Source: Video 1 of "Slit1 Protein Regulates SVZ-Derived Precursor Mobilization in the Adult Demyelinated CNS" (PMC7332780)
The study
The authors use Slit1 knockout mice, with heterozygotes (Slit1+/-) as controls, to test what Slit1 does in neural precursors derived from the subventricular zone, in brains with a demyelinating lesion and in culture.

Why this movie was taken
It belongs to the culture assay. Cells from cerebral hemispheres of newborn (P1) mice were selected magnetically for the precursor marker PSA-NCAM, grown floating for 5 days to form neurospheres, then plated on poly-ornithine/laminin and filmed. The image is a single greyscale transmitted-light field, with no fluorescent marker, printed label, clock or scale bar. The file has no descriptive caption, so it is unsure whether this sphere is Slit1+/- or Slit1-/-. The methods give one frame every 15 min for 12 h, but the file has about 70 distinct frames, so the exact timing is unsure. Scale not given.

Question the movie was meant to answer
What do the sphere and its cells do over time after plating, and if cells move, in what pattern, how fast and in which directions?

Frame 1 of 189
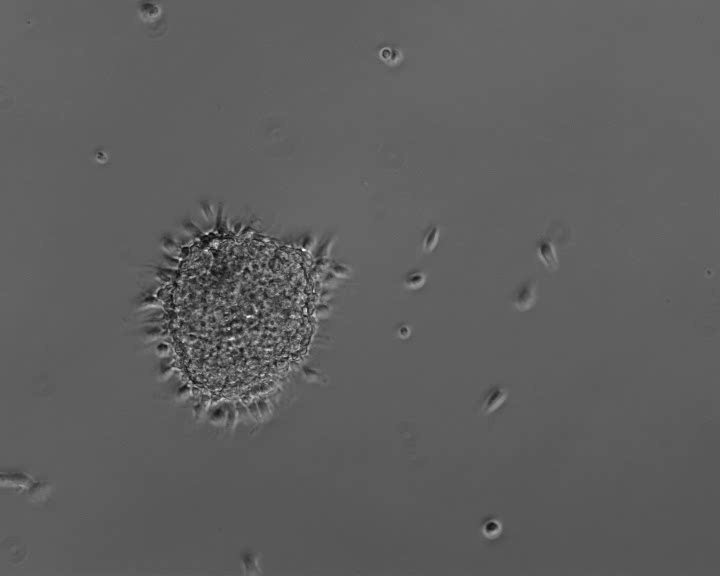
This neurosphere is a ball of hundreds of tightly packed neural precursors, newly given a surface to crawl on. Its cells were selected for PSA-NCAM, an adhesion molecule whose polysialic acid chains loosen cell-cell contact and, in other work, help precursors migrate. Laminin is a ligand for integrins, so cells at the rim can grip it, extend a leading process, and pull the nucleus and cell body after it. Whether a cell leaves depends on traction outward against cohesion with its neighbours. Slit1, secreted by cells and read through Robo receptors, often repels cells or axons in other systems; the experiment asks whether losing it changes this dispersal. The genotype here is uncertain.

The sphere has already attached and begun to spread: its core is still compact, with a sharp border, but short processes and a few cell bodies project radially around most of the rim, more sparsely along parts of the upper and lower right. They look blurred probably because they lie on the substrate, below the focal plane. No broad halo of migrated cells exists yet. Scattered single cells, some round and some spindle-shaped, lie well away; they were probably plated as loose cells, although earlier departure cannot be excluded. Movement and direction cannot be judged from one frame.

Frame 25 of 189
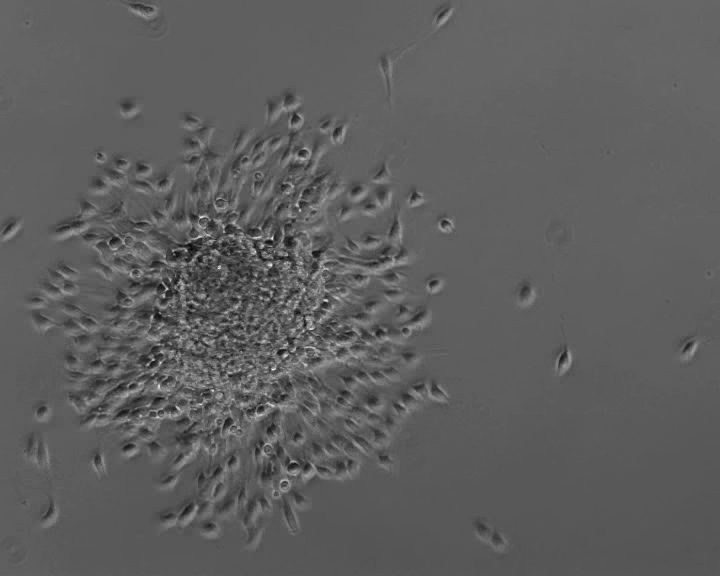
The neurosphere is dispersing into a halo of migrating precursors on all sides, so traction on laminin is now winning over cohesion. The front advances steadily by several cell-body lengths, leaving a halo nearly one original sphere diameter wide. Most emigrants are spindle-shaped and point outward, and many at the edge are separated from their neighbours. The core's once-sharp border frays, especially along its lower side, as cells probably leave the mass and flatten onto the substrate. This is too fast for division to be the main cause, although one isolated round cell becomes a close pair, probably by dividing.

The radial order could come from crowding, contact avoidance or a secreted repellent; these frames cannot separate them. Away from the sphere, loose cells move in varied directions, one trailing a long thin process. Another approached the sphere and met its rim, which gives no support for strong long-range repulsion, though this is a single cell.

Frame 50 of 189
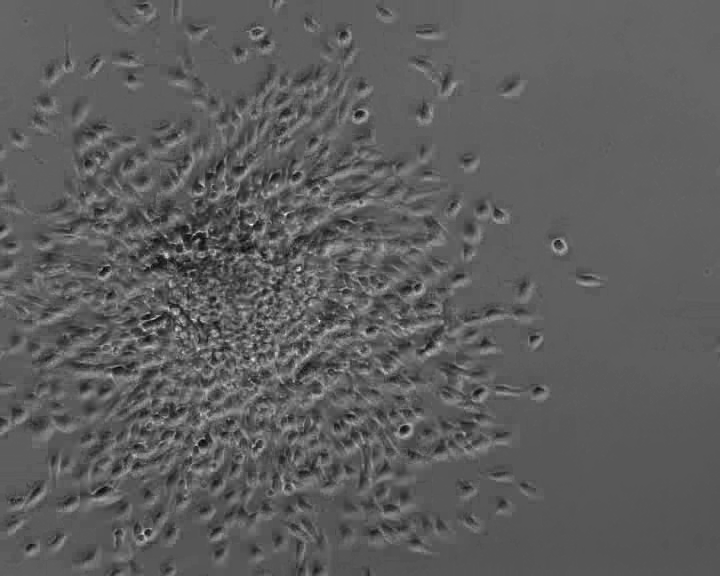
The neurosphere is losing its three-dimensional form as its core flattens and feeds the migrating sheet. The core's rim is still sharp early in the interval, then becomes patchy: small, tightly packed cells still fill the centre and part of their curved border stays traceable, while a darker patch gathers on the upper left side and looks thickly piled. Cohesion therefore still holds part of the reserve. Loss of cells from the core, rather than division, probably supplies most of the growing halo.

The front keeps advancing without an obvious burst, by roughly half the original sphere diameter on the open side; elsewhere cells reach or leave the field, so their full spread cannot be measured. Near the core, crowded spindle cells still form radial streams. Beyond them, many cells are detached, and some lie crosswise to the outward direction, which suggests that crowding or neighbour contact helps align them, although a weakening secreted cue would look similar.

Emigrants also reach the area of the loose cells and come close to them, again giving no sign of strong mutual repulsion.

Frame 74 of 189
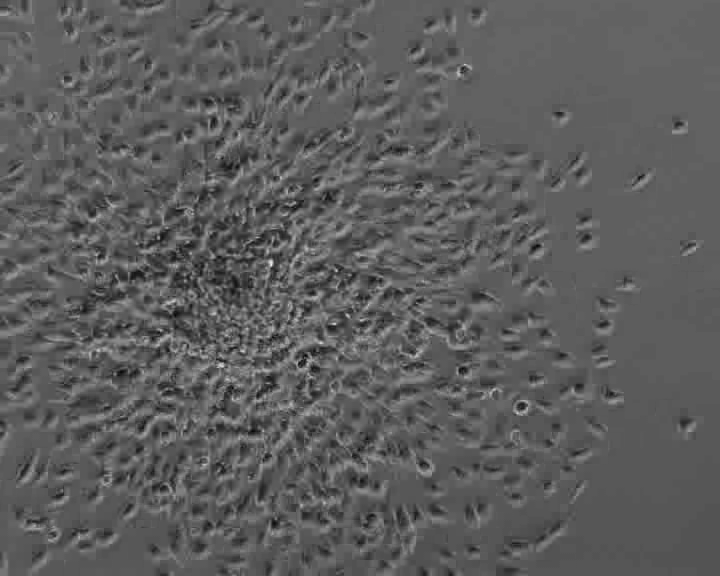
The neurosphere keeps feeding its outer field while a cohesive reserve persists at its centre. The thickly piled patch breaks up and regroups, and by the end a broad, dimmer patch lies nearer the centre. A rounded patch of small, tightly packed cells remains beside it, and part of its curved border stays visible well into this interval, so cohesion still holds some cells together.

On the open side, the front advances by about half a sphere diameter, nearly as fast as before and without a clear burst, and a few lone cells lead it. On the upper side, formerly sparse ground fills with separate cells. Radial streams survive near the core, whereas outer cells point in mixed directions, several crosswise. This supports a link between crowding and alignment, since free cells probably turn more easily, but a cue fading with distance still fits.

Occasional round, bright cells may be dividing or loosely attached; they are too few to explain the filling.

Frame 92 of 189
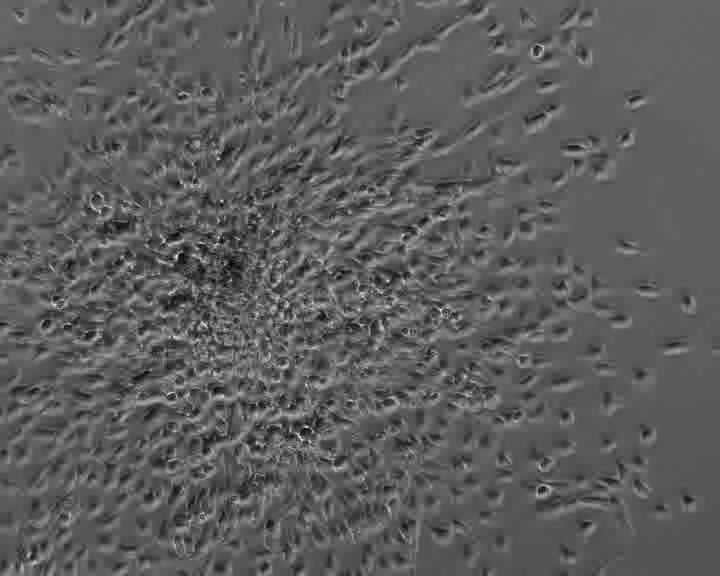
The neurosphere is still exporting precursors, and its last cohesive patch is loosening: small packed cells persist at the centre, but their curved border, traceable at first, blurs into the surrounding streams. The thick patch beside it pales and then darkens again, probably as cells pile up and rearrange while others leave.

The leaders advance by roughly another half sphere diameter, both on the upper right and on the lower open side, while the dense sheet behind them hardly moves. The fringe is therefore stretching out, as expected when freed cells outrun the crowd. On the upper right, precursors enter bare substrate as lone cells and loose end-to-end files with cell-free gaps between them. Cells therefore align even where crowding is low, which weakens crowding as the full explanation. They may follow neighbours or trails; PSA-NCAM-positive neuroblasts migrate in chains in vivo, but these files could be transient. Other edge cells still point in mixed directions.

One cell near the upper edge, already rounded at the start, becomes two equal round cells side by side that stay paired through the next update. This is probably a division; postnatal neuroblasts are known to divide while migrating (PMC8583928).

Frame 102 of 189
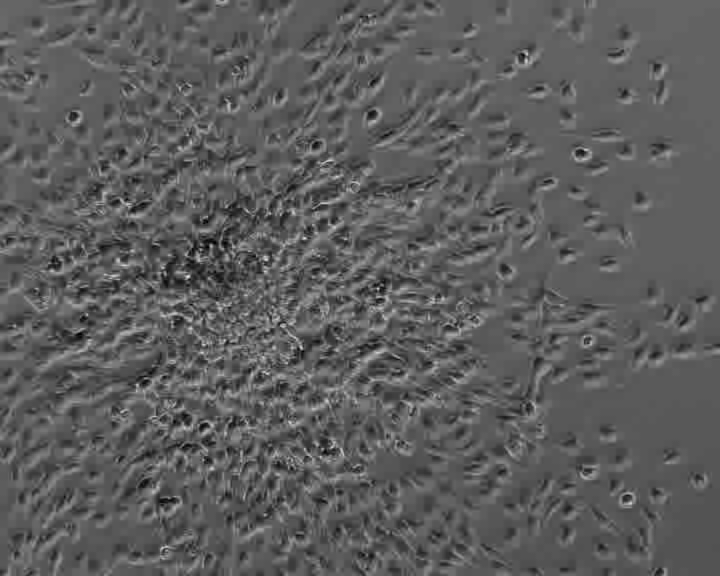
The migrating precursors are loosening from one another as they spread, and their end-to-end files prove short-lived. The long file crossing the upper right open ground fades and gives way to separate cells, while a shorter oblique bundle still runs outward nearer the core. Stable chain migration is therefore less likely than brief contact guidance, with cells probably aligning along neighbours or processes and then parting.

On the open side, lone cells keep moving outward, and the farthest ones reach the edge of the field, with one elongated cell lying across it. From here the true outer limit is out of view. A gap opens behind some of them, and a thin string of cells and processes crosses its outer edge almost at right angles to the outward direction. Even so, radial streams persist closer in.

The central packed patch and the thick patch beside it both remain, so the reserve is not exhausted. More scattered cells look round and bright. One stays round throughout, so weak attachment or a migratory pause is plausible, whereas another, low in the fringe, gives way to two slender cells and may have divided.

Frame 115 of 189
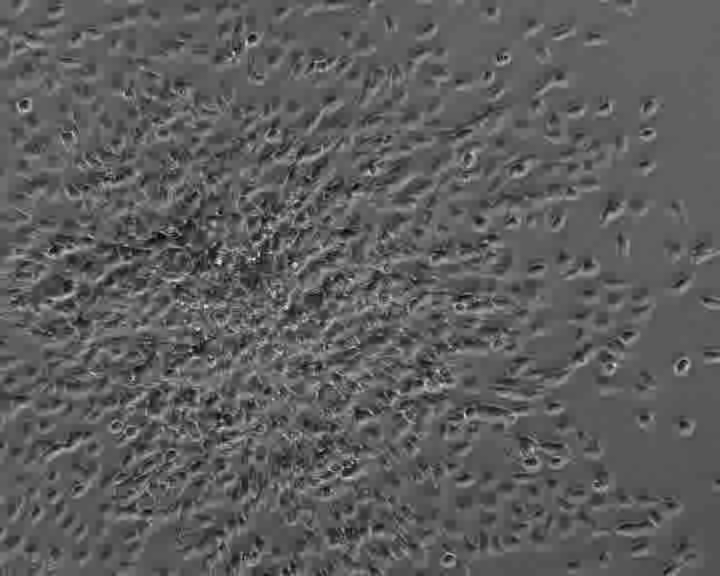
The neurosphere's last cohesive reserve is shrinking into the migrating sheet. The small packed cells at the centre occupy a smaller, less distinct patch, and elongated cells and streams now run through much of that area. The thick patch beside them thins and breaks up, leaving a few small, bright, refractile bodies that persist through much of the interval; these could be dying cells or fragments left as neighbours disperse, but without a death marker this is a guess.

On the open side, precursors keep arriving in the outermost visible ground and partly fill the gap behind it, while some already lie across the field's edge. The outer limit can no longer be followed, so this interval cannot show whether migration slows. The crosswise string disappears early, an oblique string then forms and dissolves, and a new curved file links the dense zone to the outer cells, again indicating brief contact guidance. Two outer round cells stay round without dividing, one drifting slowly, supporting weak attachment.

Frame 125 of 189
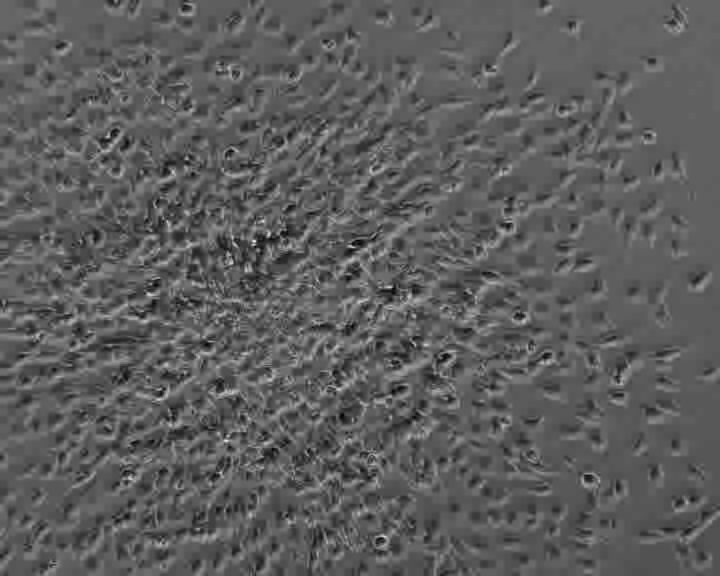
The precursors are evening out their density as outward flow from the crowded zone continues. On the open side, the gap behind the leaders fills with separate cells, the outermost visible ground gains many cells, and the sharp step between dense sheet and outer fringe becomes a gradual thinning. Because the leaders are at or beyond the field's edge, their own progress cannot be read. Crowding-biased dispersal would produce this filling, as would a cue that fades with distance.

The curved file linking the dense zone to the fringe breaks up. An oblique file above it lasts through most of the interval before dissolving, and a steep new string forms farther out, so cells' mutual guidance can outlast a single encounter without becoming a stable chain. Radial streams persist nearer the core.

Small, closely packed cells remain near the centre, beside a diminished dark patch whose cells rearrange between frames. Bright refractile bodies are still there, but whether they are dying cells remains unclear. No division is convincing, so redistribution probably dominates.

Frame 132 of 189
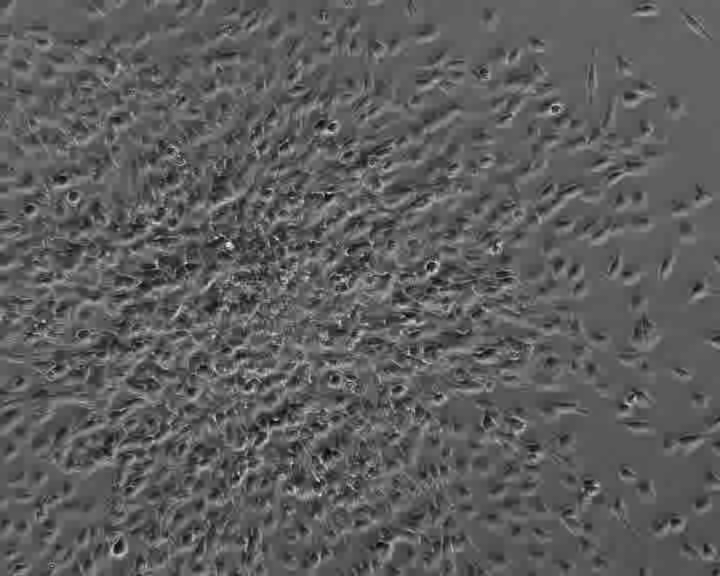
The neurosphere's remaining piled-up reserve is flattening into the sheet. Its dark patch first contracts to a compact clump, then mostly disperses into small, closely packed cells, leaving one conspicuous refractile body. Most of the earlier bright bodies have gone, so some may have been rounded cells that flattened or left, though cleared debris is possible.

One round cell low in the sheet stays in place and becomes a close pair of round cells, then elongated cells occupy that spot. This is a convincing division: precursors are still cycling while they migrate, although single events like this cannot supply the halo.

On the open side, dense radial streams still point outward, while cell-poor gaps reopen beyond them, so the evening-out of density is local and reversible. The steep string separates into slender spindle cells, and short oblique files appear nearby, again fitting transient contact guidance. The outermost visible ground holds about as many cells as before; with the field ending there, arrivals and departures cannot be separated, and the image updates in jumps too large to trace most cells individually.

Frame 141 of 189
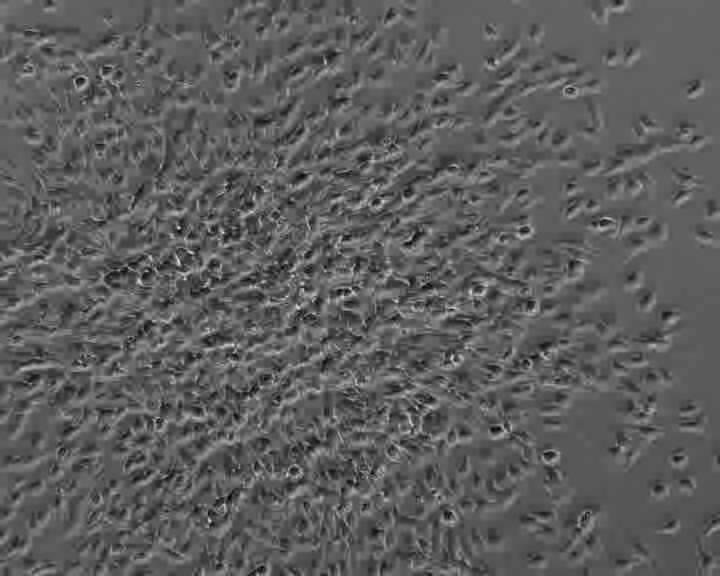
The last thick part of the neurosphere is resolving into individual precursors within the sheet. Where the dark patch lay, a few dark cells remain at first; by the end a short row of rounded cells with distinct borders sits there, apparently not yet elongated, while spindle cells stream around it. The bright refractile body disappears early without a visible division, so it may have been debris or a rounded cell that flattened.

On the open side, radial streams still deliver cells outward and partly fill the gap at mid-height, whereas a gap lower down persists. The farthest strip beyond loses cells, which either left the field or turned back, so no advance of the outer limit can be measured. Guidance there remains temporary: the steep spindle cells disperse, a curved crosswise string appears low in the fringe and is gone by the end, and a long outward-pointing file forms higher up. One round cell there drifts slowly outward without dividing, fitting weak attachment.

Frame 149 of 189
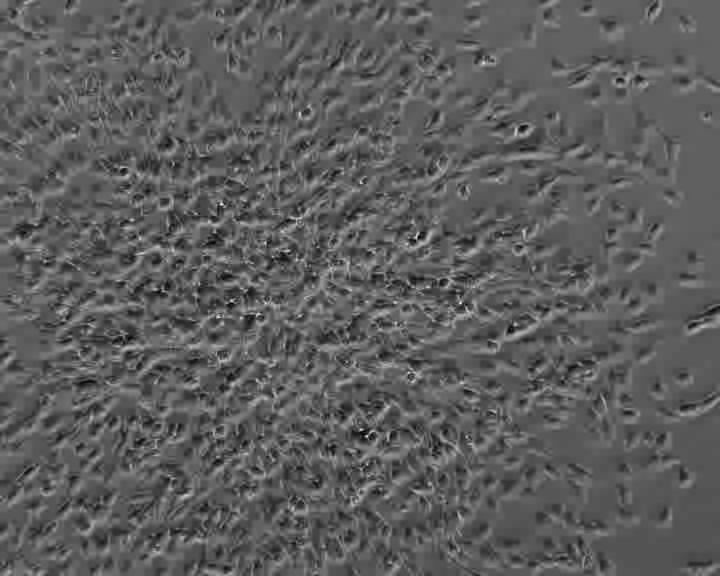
The sphere's last unspread precursors are joining the sheet. The short row of rounded cells disappears early, and elongated cells and a few small dark cells take its place. These cells probably gained a grip on laminin and elongated or moved off, though a tight cluster near the centre remains.

On the open side, separate cells partly fill the lower gap, and the upper outer ground gains cells as well, so supply from the sheet still reaches the fringe; the leaders themselves are at or beyond the edge of view. A long curved file now links the dense zone to the fringe and persists to the end, so guidance along neighbours or processes can last longer than the brief strings suggested. Two unusually large, elongated bodies appear near the outer edge; the first shifts outward, but their identity is unclear.

The slowly drifting round cell at the upper fringe ends beside a second small round cell, and another round cell low in the sheet briefly becomes a close pair. Either could be division, but arriving neighbours would look similar, and so few events cannot supply the halo.

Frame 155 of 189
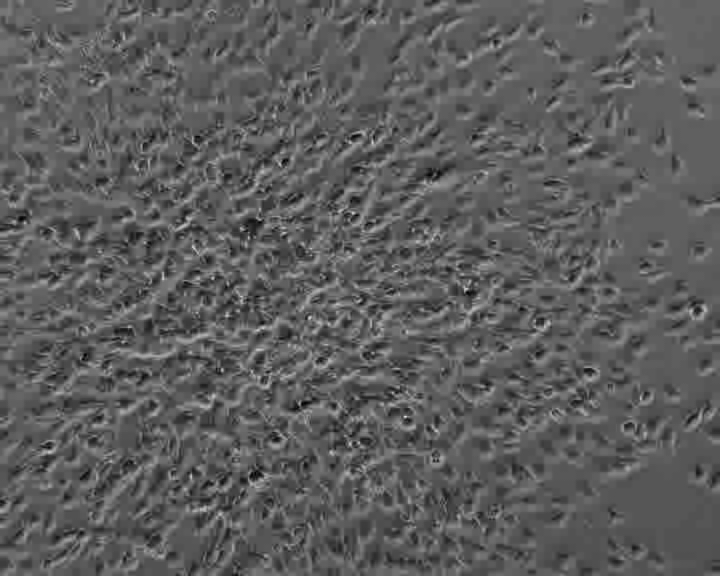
The precursors keep redistributing, and the last cohesive cells still come together and loosen. Near the centre, a short row of cells with bright borders gives way to a compact dark clump, which then breaks up to leave a few dark cells. The reserve is therefore not simply draining away: cells probably still adhere and pile up briefly before spreading on laminin. A small refractile body beside them appears and is gone by the end, its identity unknown.

On the open side, the long curved file dissolves and separate cells and short streams fill much of the space beneath it, so this longer-lived guidance also proves temporary. A branched string low in the fringe comes and goes as well. The large elongated bodies leave the edge or change shape early. Lower bare ground persists, and cell density in the outermost visible ground hardly changes; whether cells are advancing beyond it cannot be seen. Several round, bright-rimmed cells now lie in the fringe; they may be pausing, loosely attached or entering division, but no division is convincing.

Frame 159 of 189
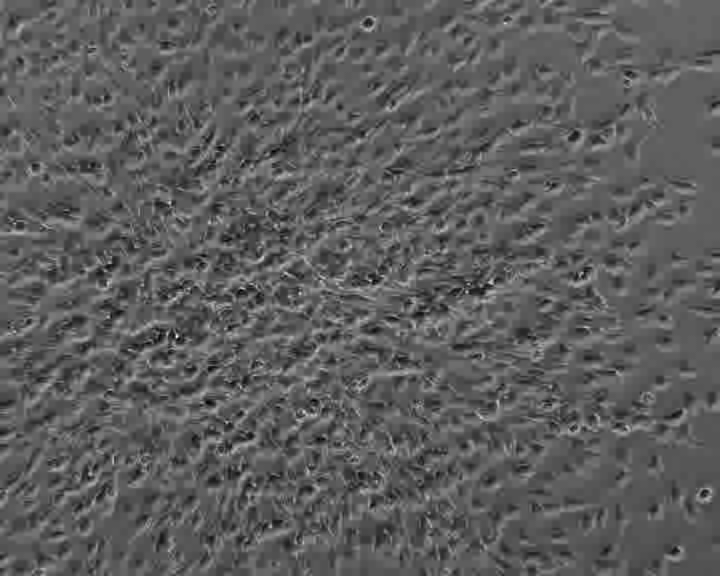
Outward flow from the crowded sheet is now extending its edge: on the open side, precursors and short radial streams occupy much of the mid-height space behind the leaders, and separate cells enter part of the lower bare ground. The upper bare patch remains, so filling is uneven, and the true outer limit may lie beyond the field.

Two new outward-pointing files reach into the fringe, one high and one low. Cells are still using neighbours or processes as guides, though earlier files did not last.

Near the centre, the dark clump disperses, regroups briefly with bright-bordered cells, then loosens again. Farther out, a small dark group keeps its place and lengthens along the radial direction, probably cells adhering to one another while others move past. Thin parallel strands now run from the centre toward it; they could be cell processes, perhaps early neurites, that guide migrants.

Several round cells appear near the upper edge, but only one persists; none convincingly divides.

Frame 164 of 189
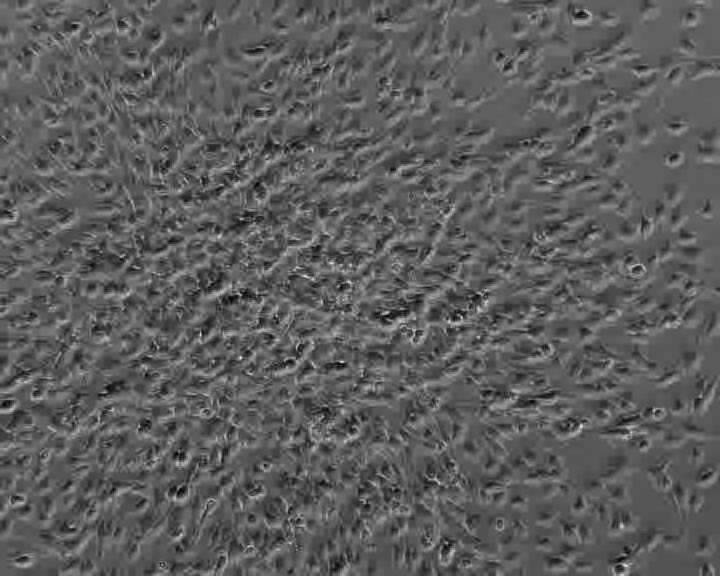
Precursors are colonising the remaining open ground as separate cells instead of advancing as one sheet, and the outer field fills more here than in any recent interval. The bare patch high on the open side now holds several spaced cells, some rounded and some elongated in differing directions. Part of the jump is timing: across the first of only two image updates the cells are rearranged as much as they usually are in two, so an image was probably skipped and the flow need not have quickened. Crowding-driven supply, followed by weaker directional persistence once cells are free, would produce this, although a fading secreted cue remains possible. Lower gaps persist, and individual routes cannot be read.

The low outward file lengthens, then breaks into a shorter bundle and separate cells, while the upper file scatters: both were again temporary guides. Near the centre, a small granular cluster becomes a short dark group in about the same place, so some cohesion remains. The farther dark group keeps its position beside a second elongated group, but the thin strands no longer form a clear track, weakening the neurite suggestion.

One round cell beside the low file apparently drifts slightly without dividing; close round pairs elsewhere could be daughters or merely neighbours.

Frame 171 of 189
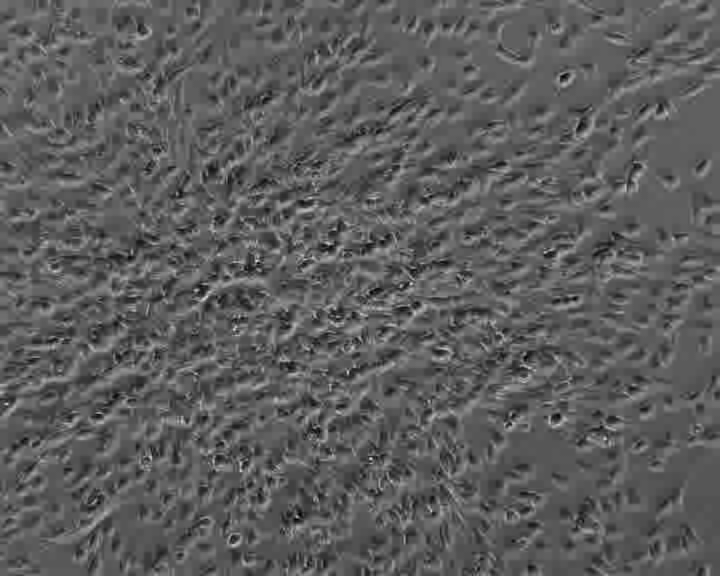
The last adherent groups are coming apart, leaving the sphere's former centre as part of a fairly continuous migrating sheet. The two dark elongated groups beyond the centre disappear at the first image update, leaving at most a round cell nearby. A small cluster gathers nearer the centre and then loosens into spindle cells, so precursors still stick together briefly while their neighbours stream past.

Outward-pointing streams persist on the open side. A long file appears there and breaks up, and farther out a cluster of slender cells or processes is replaced by a file reaching the field's edge. Guidance by contact is therefore repeatedly rebuilt from changing cells, probably without stable chains. The lower gap changes shape but stays partly bare, and the upper outer patch holds only one or two cells, so net advance is slight.

That single cell is later replaced by two, but arrivals explain this as well as division. With three updates, routes cannot be traced.

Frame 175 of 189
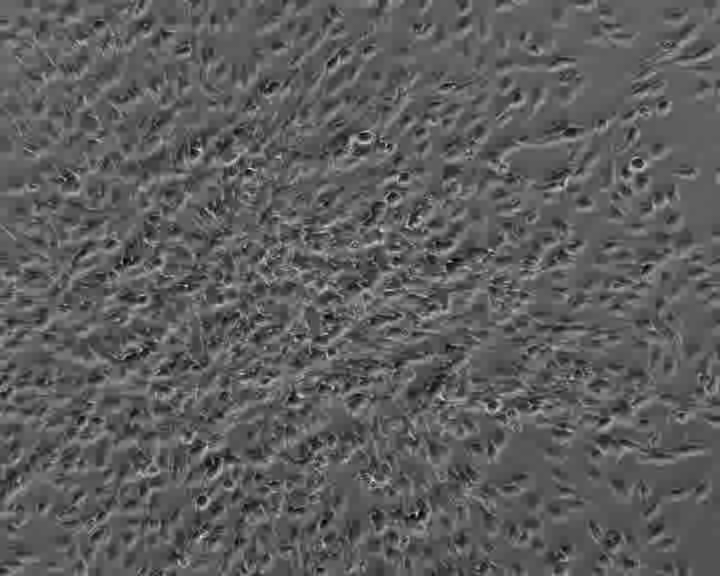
The migrating sheet stays confluent over the sphere's former centre, but the precursors there no longer gather into a lasting clump. Elongated cells run across the former core, and only small cell-free spaces open just below it by the end. Departures and arrivals probably nearly balance there, although cells this crowded cannot be traced through three image updates.

On the open side, an outward file forms along the upper border of the lower gap and survives, changed in shape, through the updates. It is a somewhat steadier contact guide than most earlier strings, perhaps because bare ground flanks it. A curved file high in the fringe appears only at the end. Several cells gather in the upper outer patch around a round one, yet cell-poor ground remains around them, so supply there is local and patchy.

One round cell near the upper edge becomes a close pair of smaller cells in exactly its place, then neither is recognisable. Division is the likeliest reading, although a passing neighbour cannot be excluded. Another round cell in the fringe stays nearly still without dividing.

